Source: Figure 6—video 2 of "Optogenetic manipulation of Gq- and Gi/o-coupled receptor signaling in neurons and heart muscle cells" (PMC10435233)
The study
The authors express light-activated, G-protein-coupled animal rhodopsins in zebrafish hindbrain neurons or heart muscle cells, stimulate them with light, and test what this does and through which signalling.

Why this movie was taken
It belongs to a drug test with BaCl2, an inhibitor of inward-rectifier K+ channels (GIRKs). Living 4-day-old larvae in agarose express lamprey parapinopsin (LamPP, Gi/o-coupled) in heart muscle cells. Left: untreated control. Right: larva given BaCl2 (1 mM, 15 min) after trial 2. Trial 1 (right label "before BaCl2 Tx") is shown first, then trial 5 (right label "after BaCl2 Tx"). In each trial the heart area gets 405 nm light for 1 s (0.5 mW/mm2); a purple circle marks its timing. Trials were 10 min apart within each series. Greyscale; the methods describe an infrared camera at 67 fps for heartbeats, but what brightness reports here is not stated. Printed clock, apparently in seconds relative to the light and restarting for each trial; no scale bar.

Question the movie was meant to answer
How does the heart move before, during and after the light, and does this differ between trials or between the two larvae?

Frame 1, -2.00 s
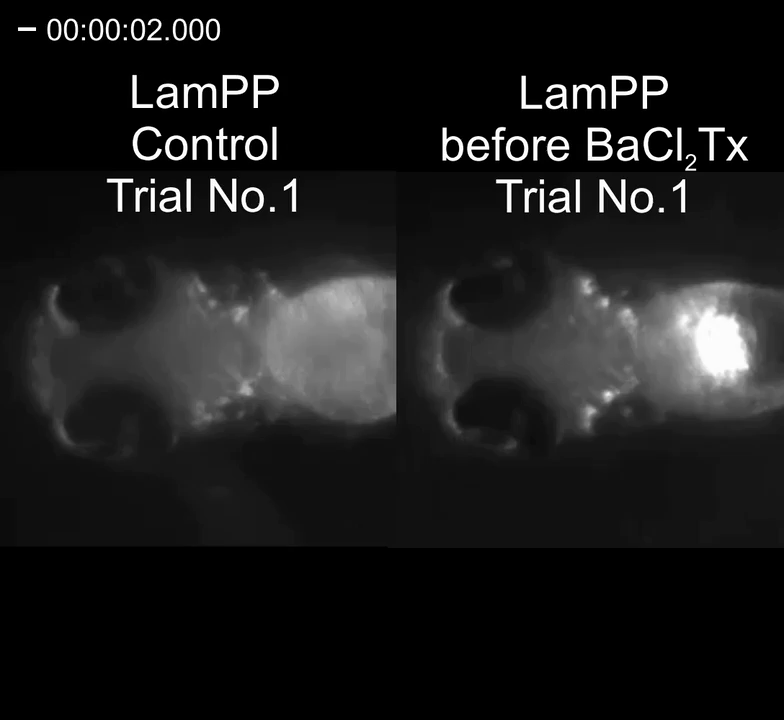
The heart of a 4-day-old zebrafish drives itself: pacemaker cells at the venous inlet depolarise spontaneously, and the excitation spreads from atrium to ventricle, where calcium entry triggers contraction. Vagal acetylcholine normally slows this rhythm through Gi/o-coupled muscarinic receptors. LamPP gives the heart muscle cells a light-operated entry to the same pathway. At 405 nm the opsin should activate Gi/o, whose released βγ subunits can open GIRK channels; K+ efflux would then hold the cells too negative to fire, while the αi subunit lowers cAMP. Barium plugs inward-rectifier K+ channels, so if GIRKs carry the effect, the drug should weaken any light-induced arrest.

Both larvae are now 2 s from the light and undrugged, so they should respond alike. Each appears to be seen from below, with dark pigmented eyes flanking the head and the rounded yolk and belly region behind. The heart lies between the gill region and the yolk, though its chambers are not clearly outlined here. The intense patch in the right larva's belly lies behind the heart, probably yolk or gut signal, and should not be read as cardiac activity. The hearts are presumably beating, but a single frame cannot show it.

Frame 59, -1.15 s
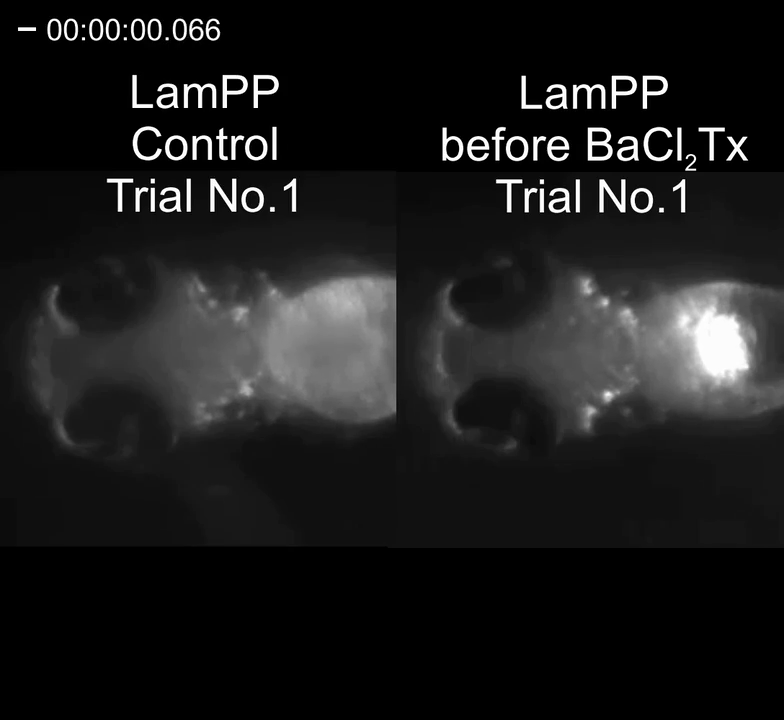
Both hearts run steadily on their own pacemakers before the violet light, which by the printed clock (−2.000 to −0.066 s) has not yet come on. In each larva a small midline patch between the gill region and the yolk brightens and dims over and over, while the eyes, gill-region spots and yolk stay in place, as chambers filling and emptying under still skin would look. The control repeats about every 0.38 s, or 2.6 beats per second; the right larva about every 0.4 s, or 2.5 per second. Both regularity and place fit the heart rather than the jaw or body.

The chambers are not outlined, so which phase of the beat makes a patch bright is not certain. LamPP is probably still mostly in its inactive state, since infrared imaging should not drive this UV-sensitive opsin. With no Gi/o stimulus and no barium yet, these two matched rhythms are the baseline for judging any arrest.

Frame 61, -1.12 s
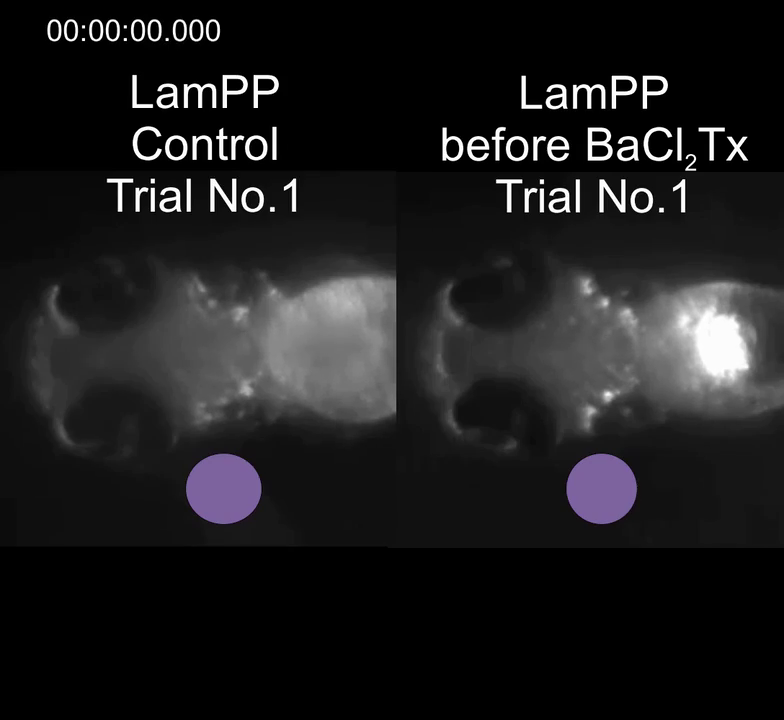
The violet light reaches the heart muscle cells while both hearts are in mid-cycle, with the marker coming on in both larvae at 0.000 s on the printed clock. LamPP in the lit cells should be changing state: absorbing a photon isomerises its retinal almost instantly, and the active opsin can then start exchanging GDP for GTP on Gi/o. In other work, lamprey parapinopsin stays active after a 405 nm pulse until longer-wavelength light resets it (PMC8097317), so each converted molecule can keep signalling without further photons.

The control's midline patch has just brightened and stays bright through these 66 ms, so a beat began just before the light; the right larva's front heart patch is dimming after its own beat. The light has not caused either phase, because all but the last instant precedes it. Releasing βγ, opening GIRKs and hyperpolarising the cells usually takes tens to hundreds of milliseconds in other cells, so any arrest would show as a missing later beat, and both undrugged larvae should be able to show it.

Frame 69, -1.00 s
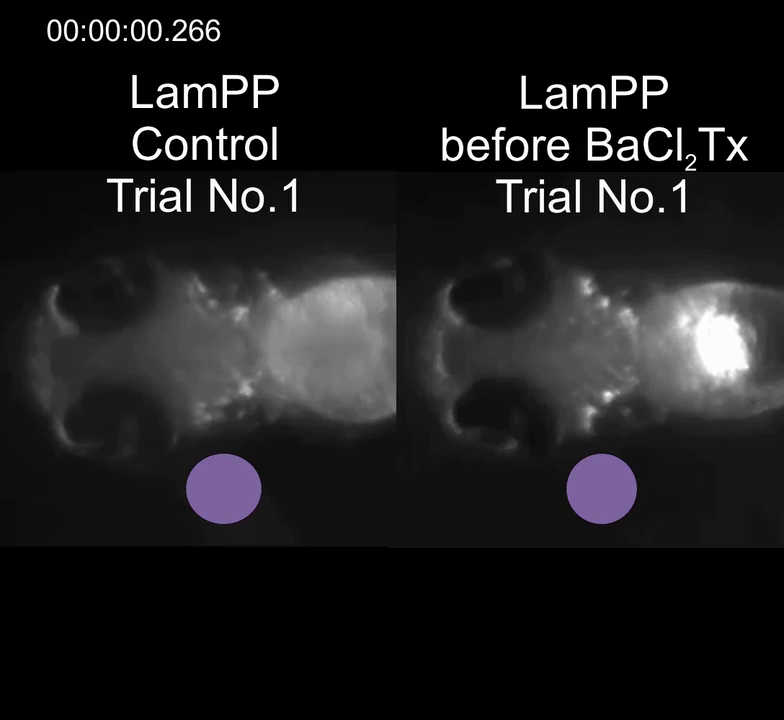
Both hearts are still beating although a quarter-second of violet light (0.000 to 0.266 s on the printed clock) has been converting LamPP and freeing βγ subunits. The control's midline patch dims from about 0.07 s and reaches its low point at 0.23 s, completing the beat that began just before the light, and then starts to brighten again. The right larva's heart patches, dim at about 0.1 s, brighten from about 0.17 s, so its pacemaker has fired a new beat under the light.

These beats come at nearly the same spacing as before the light. The pacemaker cells are therefore still reaching threshold, and any K+ current opened so far is too small to stop them. That is no surprise: in mouse heart cells driven by a red-light Gi opsin, the block took about 0.8 s to become maximal (PMC8721037). The test is whether the next beats arrive on time.

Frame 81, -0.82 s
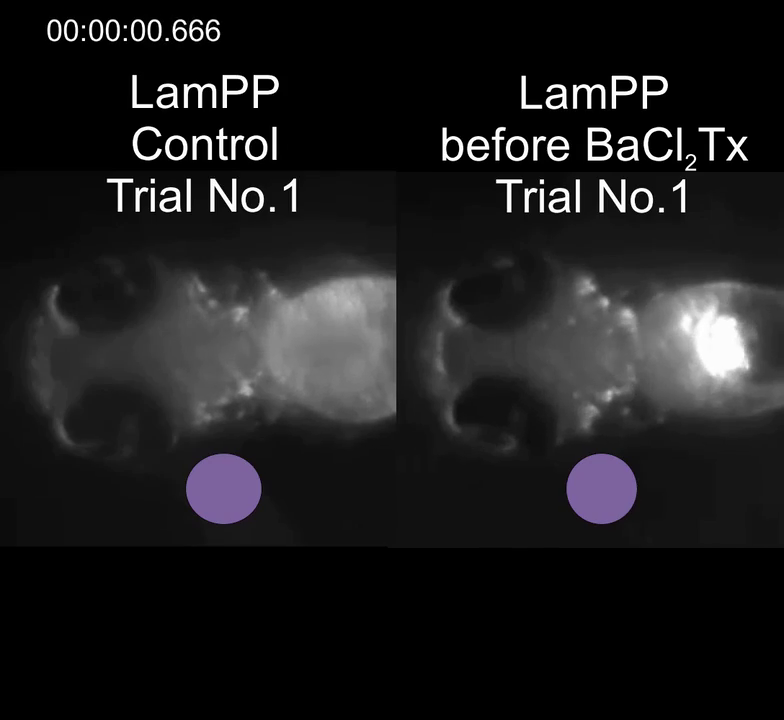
The control heart keeps its rhythm through two-thirds of a second of violet light (clock 0.266 to 0.666 s), so Gi/o signalling has not yet overcome its pacemaker. Its midline patch brightens at about 0.3 s, dims by 0.53 s and brightens again at 0.667 s, on the same 0.35–0.4 s spacing as before the light.

The right larva also finishes brightening its heart patches at about 0.3 s, but then it makes a brief movement. From 0.33 s its gill-region spots shift tailward and back, and the front of the belly patch changes outline with them, while the eyes barely move. Because gill region and belly move together, this is a jaw, gill or body twitch rather than a heartbeat, perhaps a reaction to the violet flash. It hides the heart just when the next beat would be due, at about 0.6–0.7 s, so this heart could have missed that beat or made it unseen.

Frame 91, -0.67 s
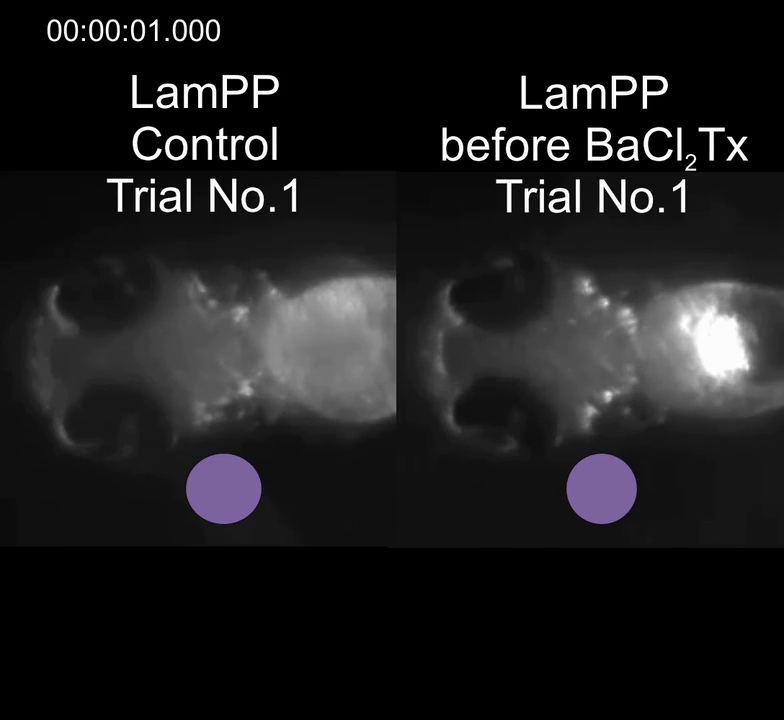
The two undrugged hearts now differ: the control beats once more under the light (clock 0.666 to 1.000 s), while the right heart has gone quiet. In the control, the midline patch stays bright until about 0.8 s and dims by 0.97 s, a full beat at the usual spacing, so its pacemaker cells still reach threshold.

In the right larva the twitch settles by about 0.77 s and its heart patches then change only slightly. Its last clear beat brightened at about 0.2–0.3 s, so about 0.7 s, nearly two of its cycles, has passed without another clear beat, although the twitch could have hidden one. That fits GIRK channels now holding its cells below threshold. Different LamPP levels, or different light doses at the heart, could probably make one larva stop sooner than the other. Because active LamPP is stable, a pause should outlast the light.

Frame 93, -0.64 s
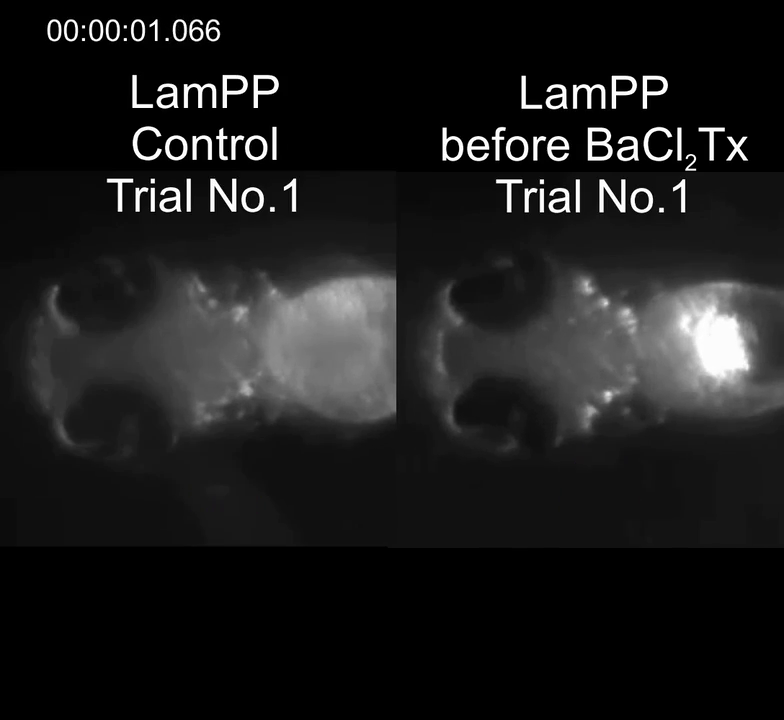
The control heart starts yet another beat just as its violet light goes off: its midline patch, dim at 1.000 s, is bright again by 1.033 s and stays so at 1.066 s on the printed clock. This comes about 0.37 s after the previous onset, so a full second of light has neither stopped nor noticeably slowed its pacemaker. The right heart shows no beat, extending its quiet to more than 0.7 s.

The light's end stops new LamPP conversion but does not return the active opsin to its resting state; in other work that takes longer-wavelength light (PMC8097317), which infrared imaging should not supply. Free βγ can therefore keep building up in the control for a while even in the dark. Recovery would probably rely on the cells silencing LamPP, hydrolysing GTP on αi and recapturing βγ so that GIRKs close.

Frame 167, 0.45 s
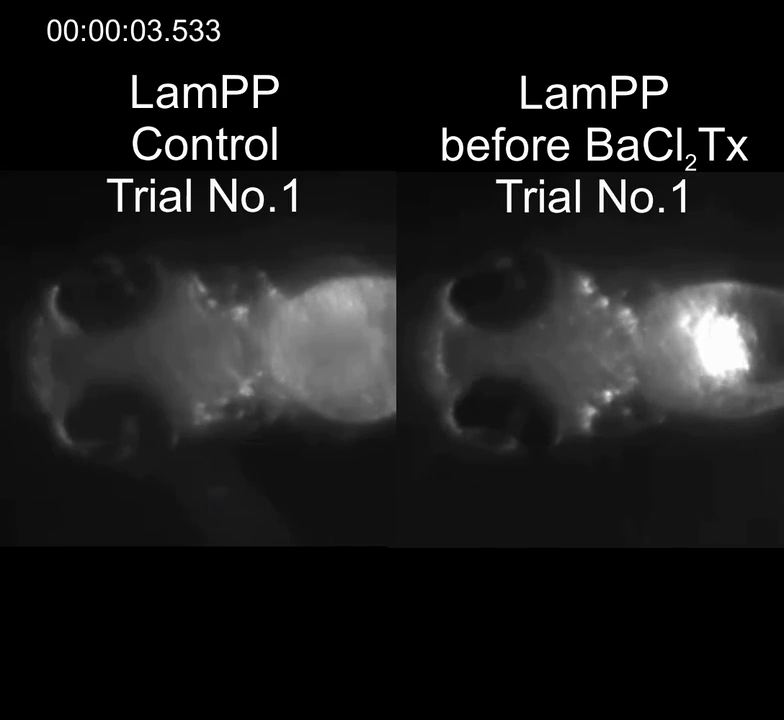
The control heart now stops too, shortly after the light has ended. The beat that began at 1.03 s dims by about 1.4 s on the printed clock, and no other follows up to 3.533 s, a gap of more than five normal cycles. The right heart also makes no beat in this stretch, so both undrugged hearts are in arrest. The control had kept its normal spacing right up to its last beat and then missed the next one outright, as when K+ efflux finally carries pacemaker cells below threshold, rather than slowing gradually. The delay beyond the light fits stable active LamPP still supplying βγ.

From about 1.5 s the tissue against the front of the control's yolk darkens slowly while the yolk itself keeps its brightness. A relaxed heart can still fill passively as venous blood drains toward it, and blood would probably darken this tissue. At higher magnification in another movie of this study, both chambers are packed with red cells during LamPP arrest, which supports that reading without proving it here. A brief change at 2.2 s affects both larvae at once and comes from the recording.

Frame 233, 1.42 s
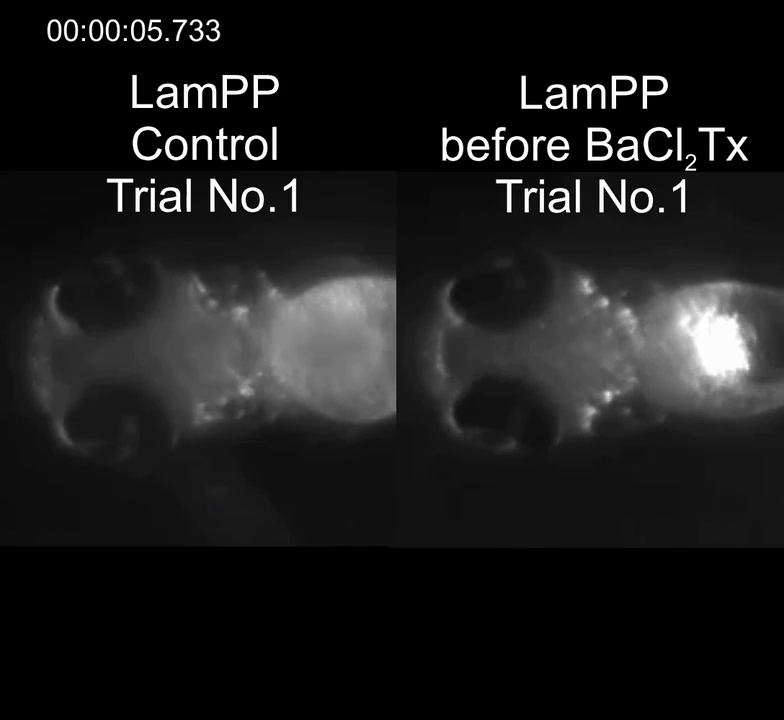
Both hearts stay arrested more than 4 s after the violet light ended: neither heart patch brightens and dims from 3.533 to 5.733 s on the printed clock, a stretch that would have held five or six beats at the rate before the light. The arrest is complete rather than a slowing, since not one beat appears. In the control, the strip in front of the yolk remains darker, as a chamber or vein that has filled and not been emptied would look; the right larva shows only slow, slight shading changes.

Stable active LamPP is probably keeping βγ supplied to GIRKs in the dark. Lowered cAMP could also act on the pacemaker, but by itself it would be expected to slow the beat more than to abolish it. Only the barium trial can begin to separate these.

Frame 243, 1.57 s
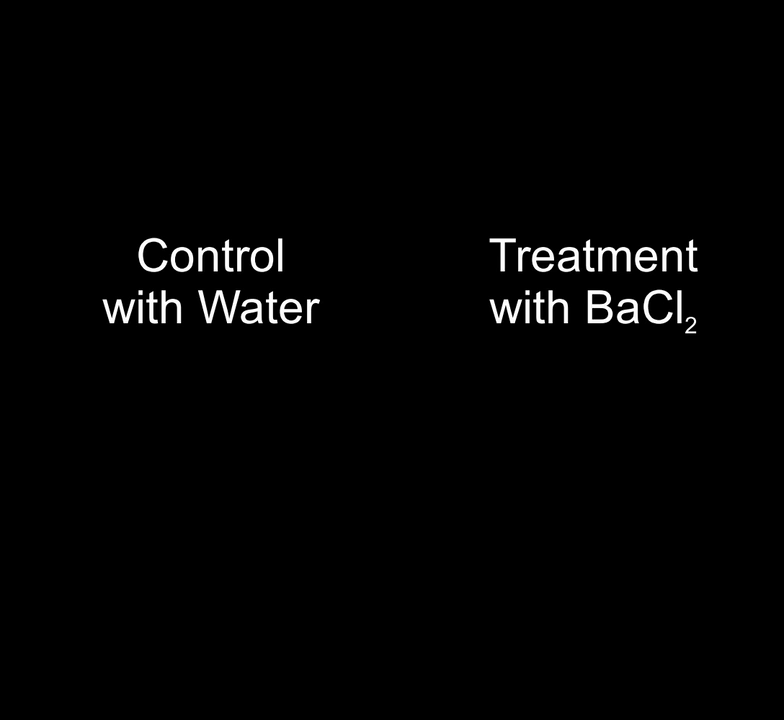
Neither heart resumes beating from 5.733 to 6.000 s on the printed clock, so trial 1 ends with both still arrested, 5 s after the pulse. The arrest therefore lasts at least 4.6 s in the control, counted from the end of its last beat, and at least about 5 s in the right larva; its full length is not shown. In another LamPP larva of this study, the next clear beat came nearly 14 s after the light began.

The larvae now part ways: the control gets only water, the other BaCl2. Ba2+, close to K+ in size but doubly charged, lodges in inward-rectifier pores and blocks them. LamPP and Gi/o should still activate and cAMP could still fall, so if GIRK current is the main brake, the treated heart should pause less. Barium also blocks Kir channels that set resting potential, so its beating before light must be checked. The water control tests whether repeated stimulation alone weakens the response. How the hearts recovered between trials is not shown.

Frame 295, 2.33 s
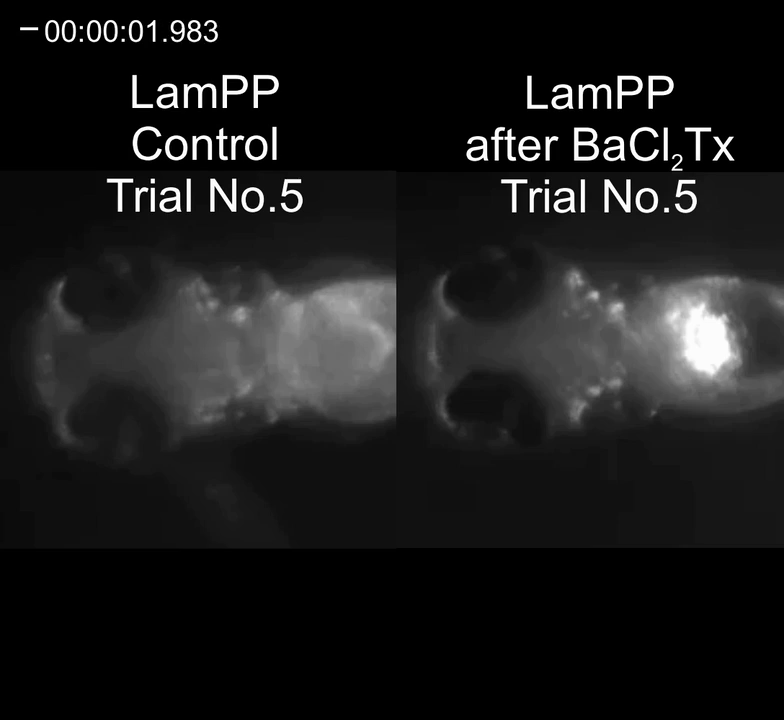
The two hearts now enter trial 5 with different K+ channels available. In the treated larva, barium should occupy GIRK pores and other inward rectifiers, leaving LamPP and Gi/o able to respond to light but with less K+ efflux to hold the cells negative. How much of the 1 mM bath crossed the skin to the heart is unknown.

The clock reads −1.983 s, so neither heart has had this trial's light. Both larvae keep their overall anatomy, and the treated one shows no obvious swelling around the heart, so barium has not grossly distorted this region. A single view cannot show whether either heart is beating.

The control has a darker band between its gill region and yolk before the light. The larva's surroundings look slightly different from trial 1, so shading should be compared within a trial rather than between trials.

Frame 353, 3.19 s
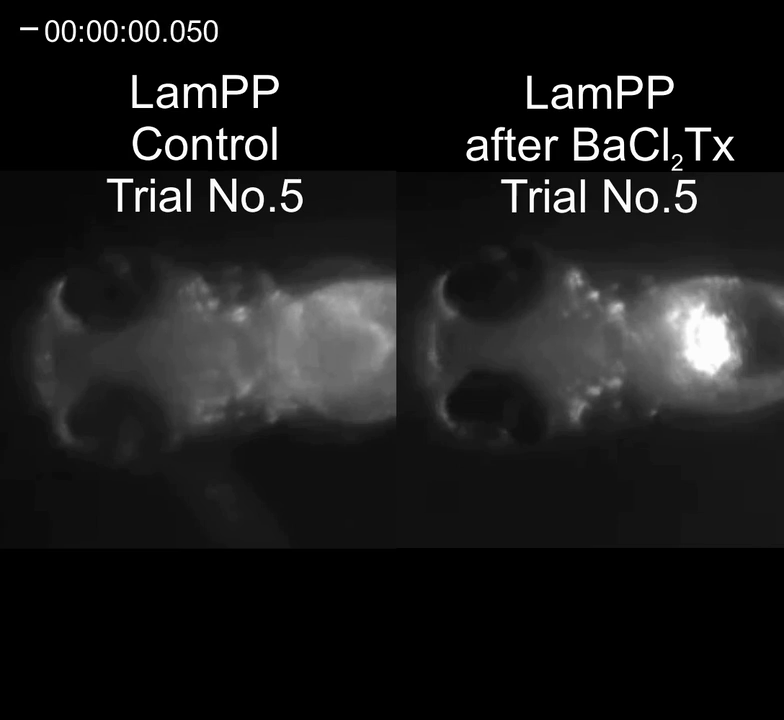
Both hearts beat steadily on their own pacemakers before the fifth light. In the control, the midline patch between the gill region and yolk brightens about every 0.43 s, or 2.3 beats per second; in the barium-treated larva, the corresponding patch brightens about every 0.46 s, close to 2.1 per second. Eyes, gill-region spots and belly signal hold still, so this is chamber motion. Both rates are lower than before trial 1, in the water control as well, so the slowing cannot be put down to barium alone; time in agarose or earlier stimulation could contribute.

In the treated heart, the tissue nearer the belly brightens about a tenth of a second before the patch farther forward, as expected if the atrium leads the ventricle, although the chambers are not outlined. Barium has therefore not stopped this heart or visibly broken its conduction, despite blocking Kir channels that help set resting potential. The control's beating shows that any brake left from earlier trials has largely worn off, despite LamPP's stable active form; arrestin binding and removal of the opsin, proposed for parapinopsin in lamprey pineal cells (PMC3031554), could do this.

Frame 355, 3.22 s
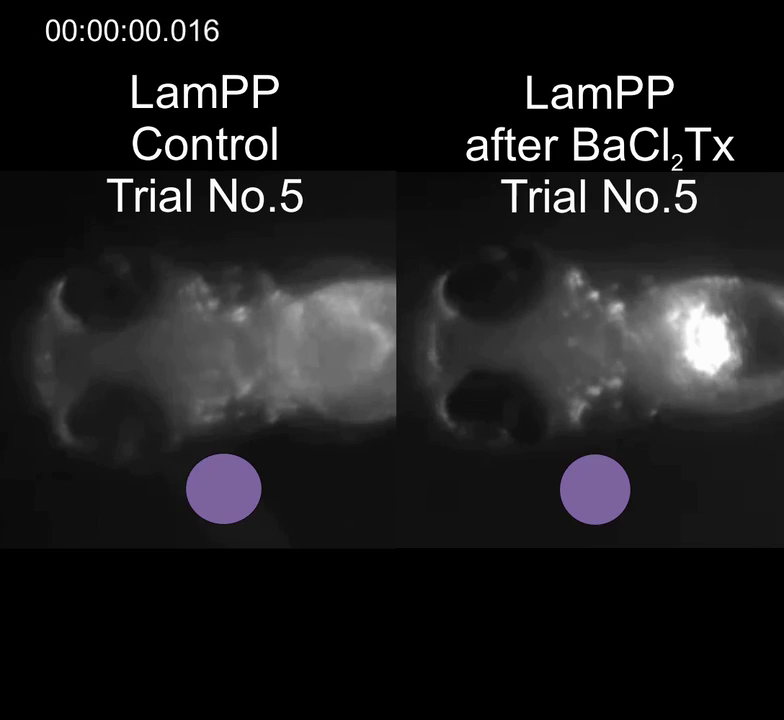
The violet light has just reached both hearts for the fifth time, with the marker on by 0.016 s on the printed clock, so LamPP is starting to activate Gi/o in both larvae, but probably only the control can turn that signal into a full GIRK current. The two hearts are caught at opposite points of their cycles: the treated heart's forward patch brightens across these 66 ms as a beat passes through it, while the control's patch is dimming at the end of one. At most about 30 ms of this was lit, too little for βγ to open channels and hold the cells below threshold, so these beats were triggered before the light and say nothing yet about barium.

The next second or so is the informative part. If GIRKs are the main brake, the control should miss beats while the treated heart keeps going. If both pause, incomplete block or another Gi/o route would be possible; if neither does, repeated stimulation may have weakened the response.

